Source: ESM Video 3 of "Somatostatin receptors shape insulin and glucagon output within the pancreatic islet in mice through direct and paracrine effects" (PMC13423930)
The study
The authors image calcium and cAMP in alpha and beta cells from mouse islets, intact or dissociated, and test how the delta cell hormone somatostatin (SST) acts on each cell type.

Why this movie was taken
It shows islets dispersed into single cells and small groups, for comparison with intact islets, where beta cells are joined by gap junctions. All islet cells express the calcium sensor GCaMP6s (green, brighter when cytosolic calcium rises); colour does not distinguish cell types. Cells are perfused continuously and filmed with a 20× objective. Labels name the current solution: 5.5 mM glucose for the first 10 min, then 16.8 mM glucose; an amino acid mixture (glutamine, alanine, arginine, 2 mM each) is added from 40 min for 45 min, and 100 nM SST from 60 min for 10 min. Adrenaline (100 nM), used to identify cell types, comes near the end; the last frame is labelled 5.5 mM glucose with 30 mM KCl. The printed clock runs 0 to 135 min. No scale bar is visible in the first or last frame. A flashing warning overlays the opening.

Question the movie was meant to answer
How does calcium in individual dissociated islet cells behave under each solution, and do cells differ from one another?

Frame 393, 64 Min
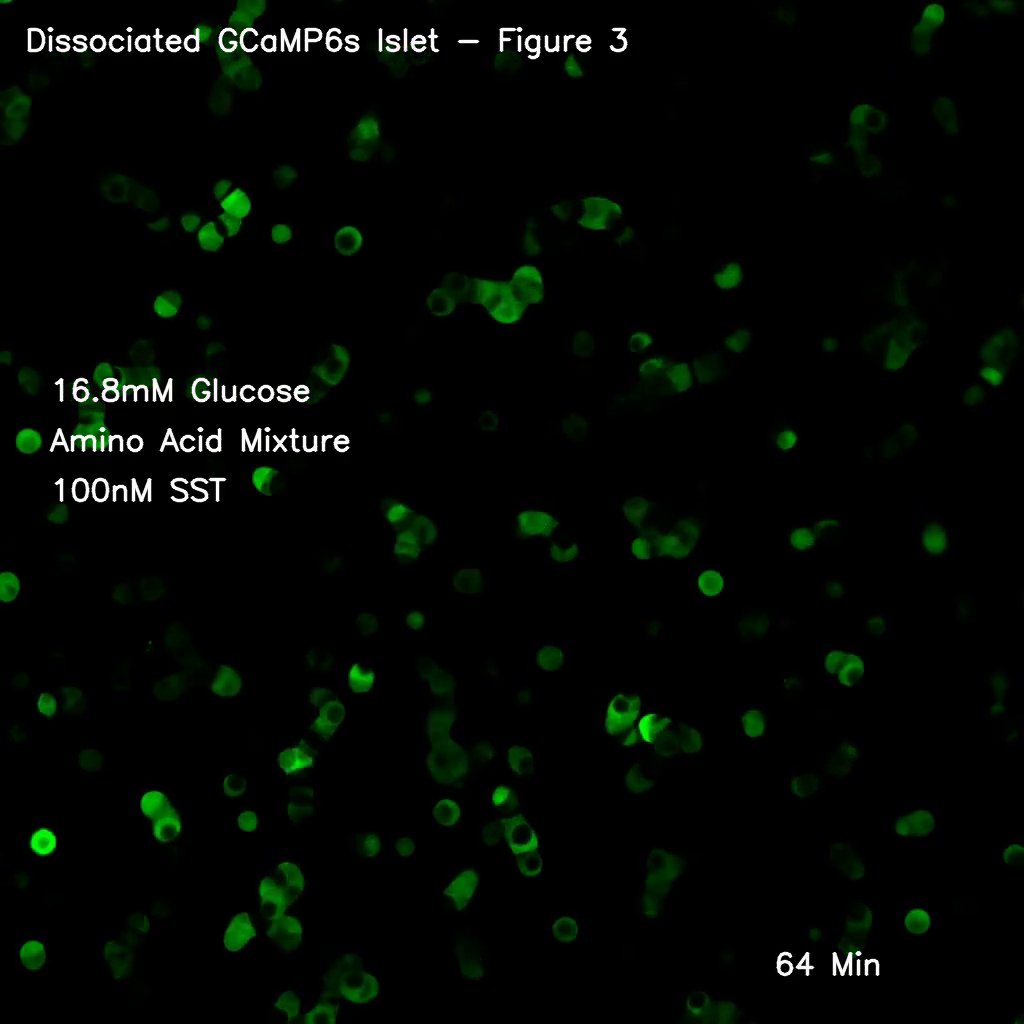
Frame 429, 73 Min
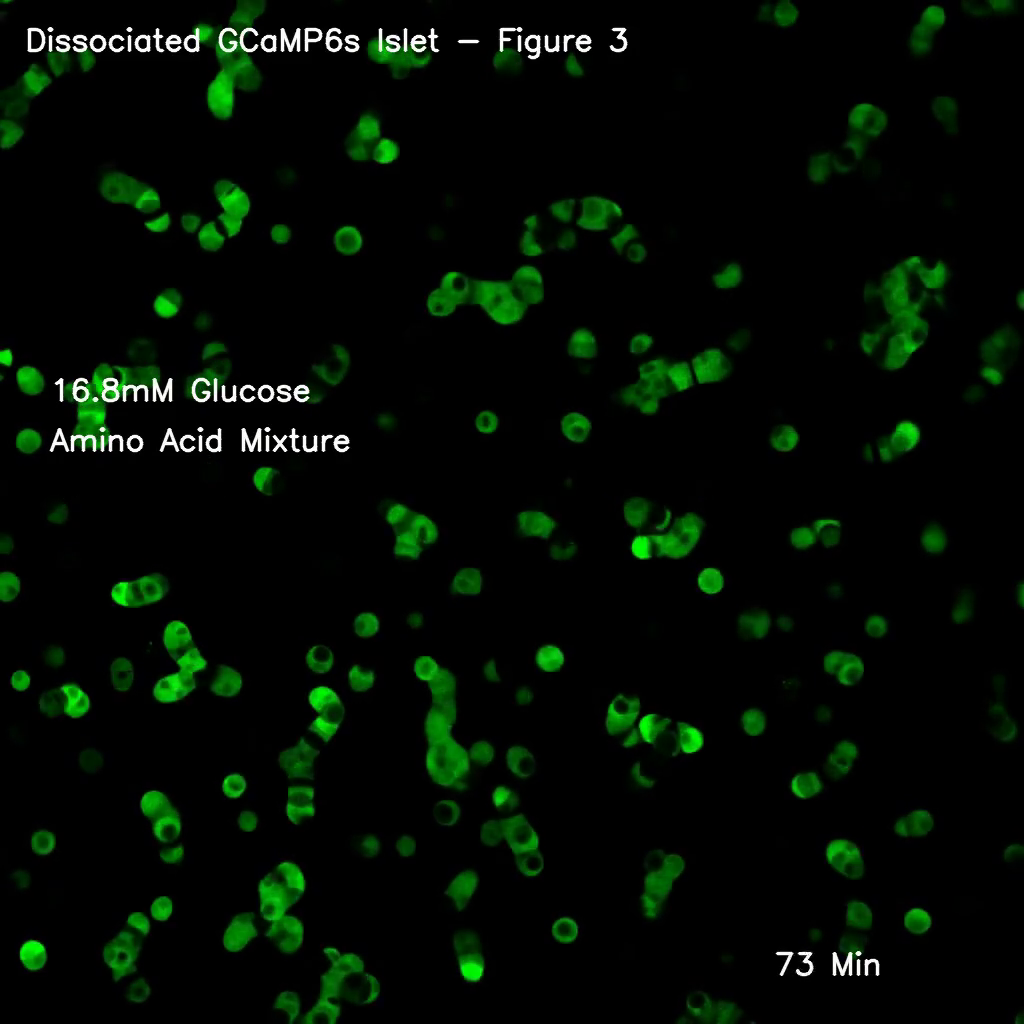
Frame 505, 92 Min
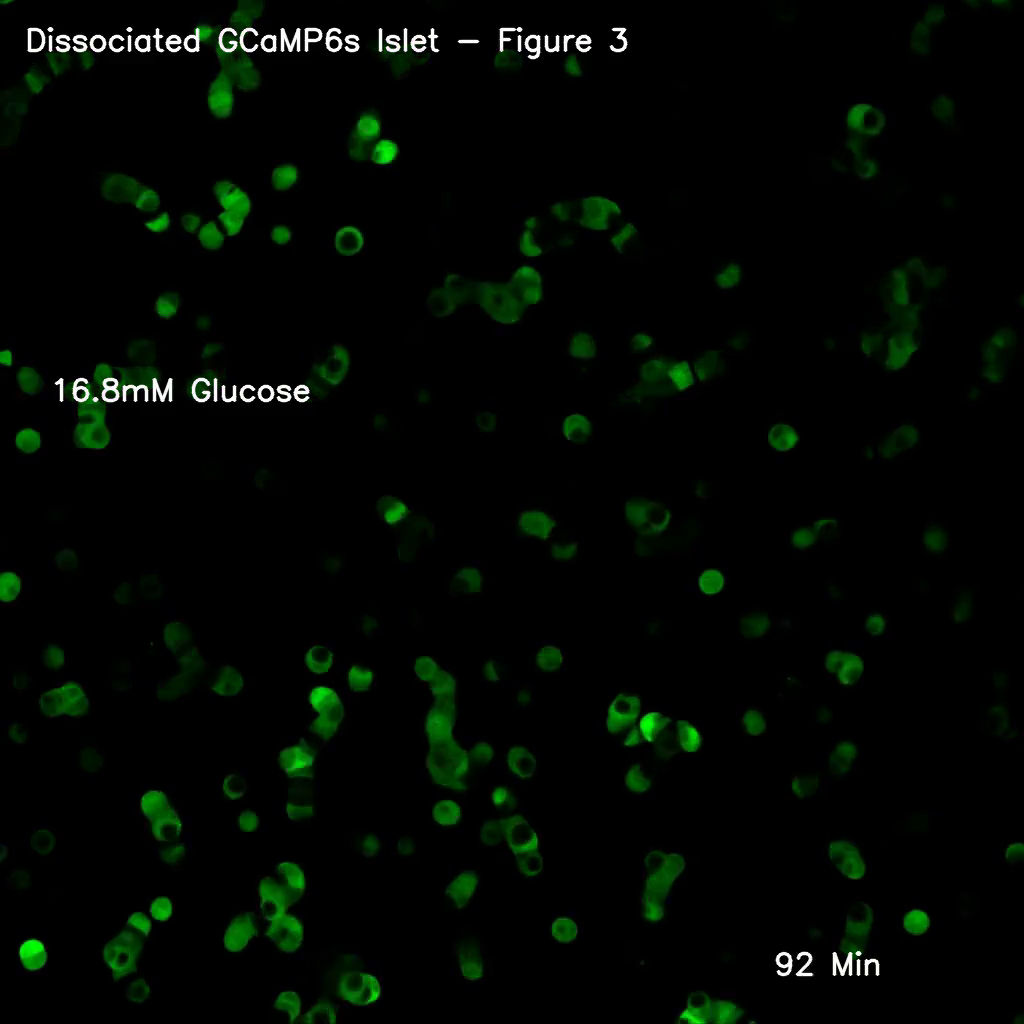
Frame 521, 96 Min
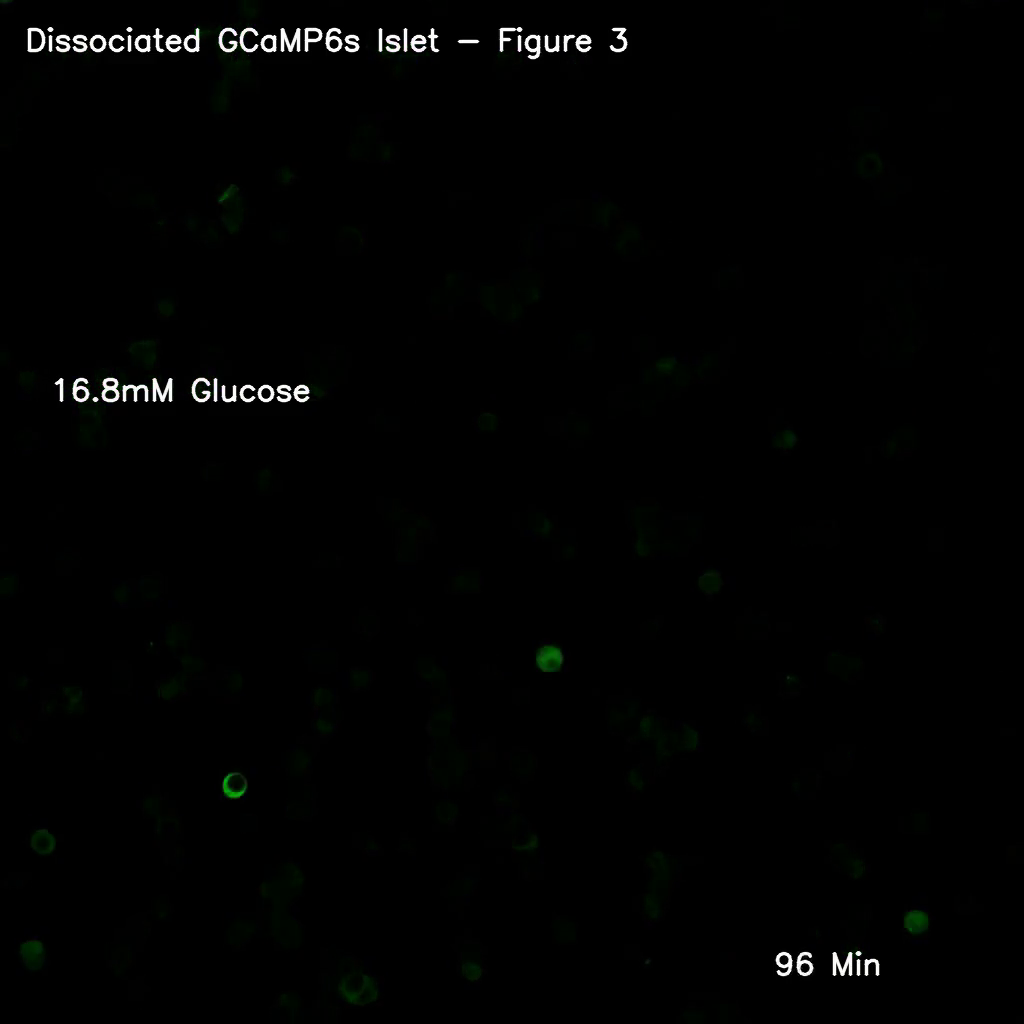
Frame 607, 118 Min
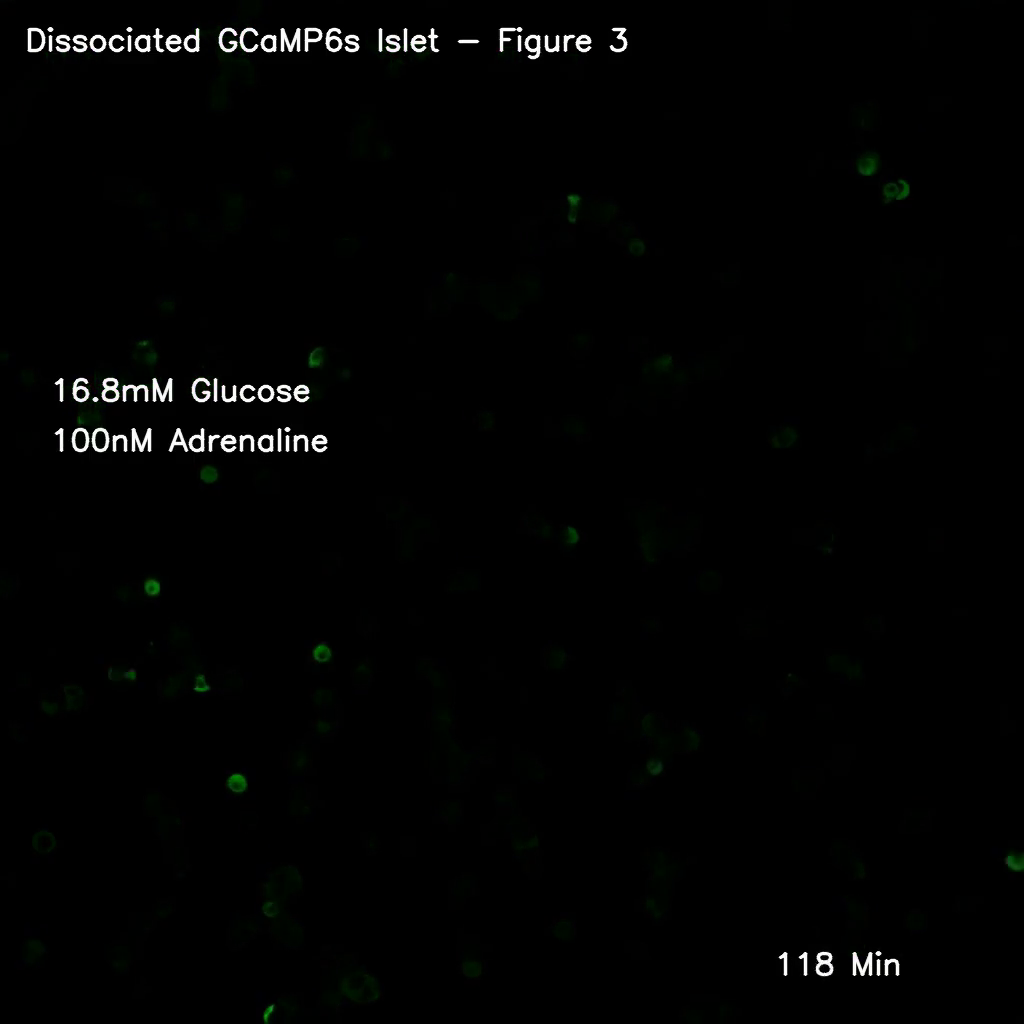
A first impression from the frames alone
Amino acid washout silences nearly every cell for minutes despite 16.8 mM glucose. Seen: most cells are raised at 92 min, nearly all are dark at 96 min, and many are active again by 101 min, with the label still at high glucose. Isolated cells do it too, so coupling is not required. Established: sodium-coupled alanine uptake loads sodium, and the sodium-potassium pump is electrogenic. Inference: once inward amino acid current stops, a still-stimulated pump could hyperpolarise cells until sodium is cleared. Calcium-activated potassium current or an ATP shift after long activity are alternatives. The background does not predict it.

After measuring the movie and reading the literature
Removing amino acids briefly quiets nearly all islet cells
When added amino acids are washed away but glucose stays high, nearly every separated mouse islet cell loses its calcium signal for about six minutes and then most start pulsing again, a dip the paper already plots but that we did not find discussed in its text.

Not testable here: voltage, sodium, ATP, ouabain, or removal of one amino acid at a time. The proposed sodium-pump mechanism is therefore undecided.

Mouse islet cells that have been pulled apart still respond to sugar and amino acids. In this movie 16.8 mM glucose alone makes them pulse out of step, with 28-61% silent at any moment; adding glutamine, alanine and arginine keeps almost all of them on. The question is what happens when only the amino acids are removed.

The observation is right. Within about two minutes of the label change calcium falls to near its 5.5 mM glucose level. Of 151 active regions, 143 drop below a tenth of their previous level, including 74 of 82 isolated ones. Silence lasts a median 6.5 min and 144 of 151 reactivate. Cells restart individually while neighbours stay dark, so it is not a display or focus failure.

It repeats in one of two other independent preparations: fully in the intact islet of Video 2, for only 2-3 min, and only partly in Video 5. Video 1 appears to be the Video 2 islet again.

The most economical explanation is that removing a strong shared drive drops every cell into a silent phase together, after which the slow glucose rhythm resumes. Active fractions before and after are similar (0.42 and 0.38), and calcium does not undershoot its resting level. Whether the silence is longer than normal is unsettled. Complete silent runs suggest so in about 100 of 114 regions against earlier runs and 87 of 108 against the next, but this counting favours short runs; including runs cut by the window, the longest earlier silence is a median 5.5 min, overlapping the dip. A slow brake such as the sodium pump is plausible: alanine/sodium cotransport acts in a beta-cell line, and the pump hyperpolarises beta cells under Gi/o agonists. Loss of amino acid fuel with KATP reopening, or calcium-activated potassium current, would look the same.

The paper already plots the event. Fig. 3a shows the dissociated beta cell mean dropping to near zero and partly returning; Fig. 2a shows it in an intact islet, Fig. 5a a partial version. No passage found discusses it. Ten searches found no report of the withdrawal dip itself, but older electrophysiology is poorly covered. Resetting of islet oscillators by a shared stimulus is known.

Verdict: real, visible in the source figures, and largely expected from losing a stimulus. Best tests of what remains: separate amino acids, and a non-metabolised sodium-cotransported analogue with ouabain.

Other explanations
(1) Sodium-pump hyperpolarisation, the first reader's idea. For: alanine/sodium cotransport contributes to calcium responses in a beta-cell line (PMC3592881); pump hyperpolarisation occurs in beta cells under Gi/o agonists (PMC9617941). Against or silent: no sodium, voltage or ouabain data; no drop below the calcium baseline (weak evidence, since calcium has a floor); incomplete in Video 5 after about 110 min of amino acids, though SST and antagonists were also given. About 15% as the dominant cause. (2) Fall in ATP/ADP and KATP reopening on losing amino acid fuel: about 25%, overlapping the best explanation. (3) Calcium-activated potassium current after long activity: possible, untested, also part of slow feedback. (4) Loss of glucagon from alpha cells: the alpha trace falls at the same time; under 10%, since isolated perfused regions do it and recover without amino acids. (5) Perfusion fault or wrong solution: about 5%; a dip at this step is also plotted for intact islets; no log available. (6) Display, focus or bleaching artefact: under 2%. (7) Rundown: does not explain recovery by about 100 min, but could explain the lower later activity. Rivals overlap, so figures do not sum to 100.

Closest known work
Nearest: PMC13423930 (source, opened): the same dip is plotted in Figs 2a, 3a, 5a; left as new is only the per-region count and the unresolved question of whether silence is prolonged. PMC9617941 (opened, passages): the sodium pump hyperpolarises beta cells under SST/Gi/o agonists and lowers calcium; no amino acid washout in passages read. PMC3592881 (opened, passages): alanine/sodium cotransport contributes to calcium and insulin responses, with a non-metabolised analogue and a modelled pump current; BRIN-BD11 line, addition not removal. PMC6364940 (opened, passages): muscarinic pulses reset and synchronise islet oscillators; receptor stimulus, intact islets. PMC9220824 (opened, passages): amino acids raise islet calcium through mitochondrial PEP/KATP; no washout in passages read. PMC9444242 (abstract only): amino acids close KATP via PKm1. All 10 searches used; none returned a report of transient silence on amino acid withdrawal at constant high glucose. Older electrophysiology is poorly covered, so absence is weak evidence.

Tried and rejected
Display scaling, frozen frames, focus loss: rejected. Coupling required: not supported, 94-96% of 79 isolated beta-like regions are silent at 94.5-96.5 min. Calcium undershoot below baseline: not found. Silence length against a cell's earlier active fraction: weak, r=-0.24. Adrenaline-activated regions: only 6, noisy, 5 of 6 silenced; no cell-type claim. Claim of clearly prolonged silence: narrowed, because the two ways of counting disagree. First segmentation script ran out of memory, rerun in a check.

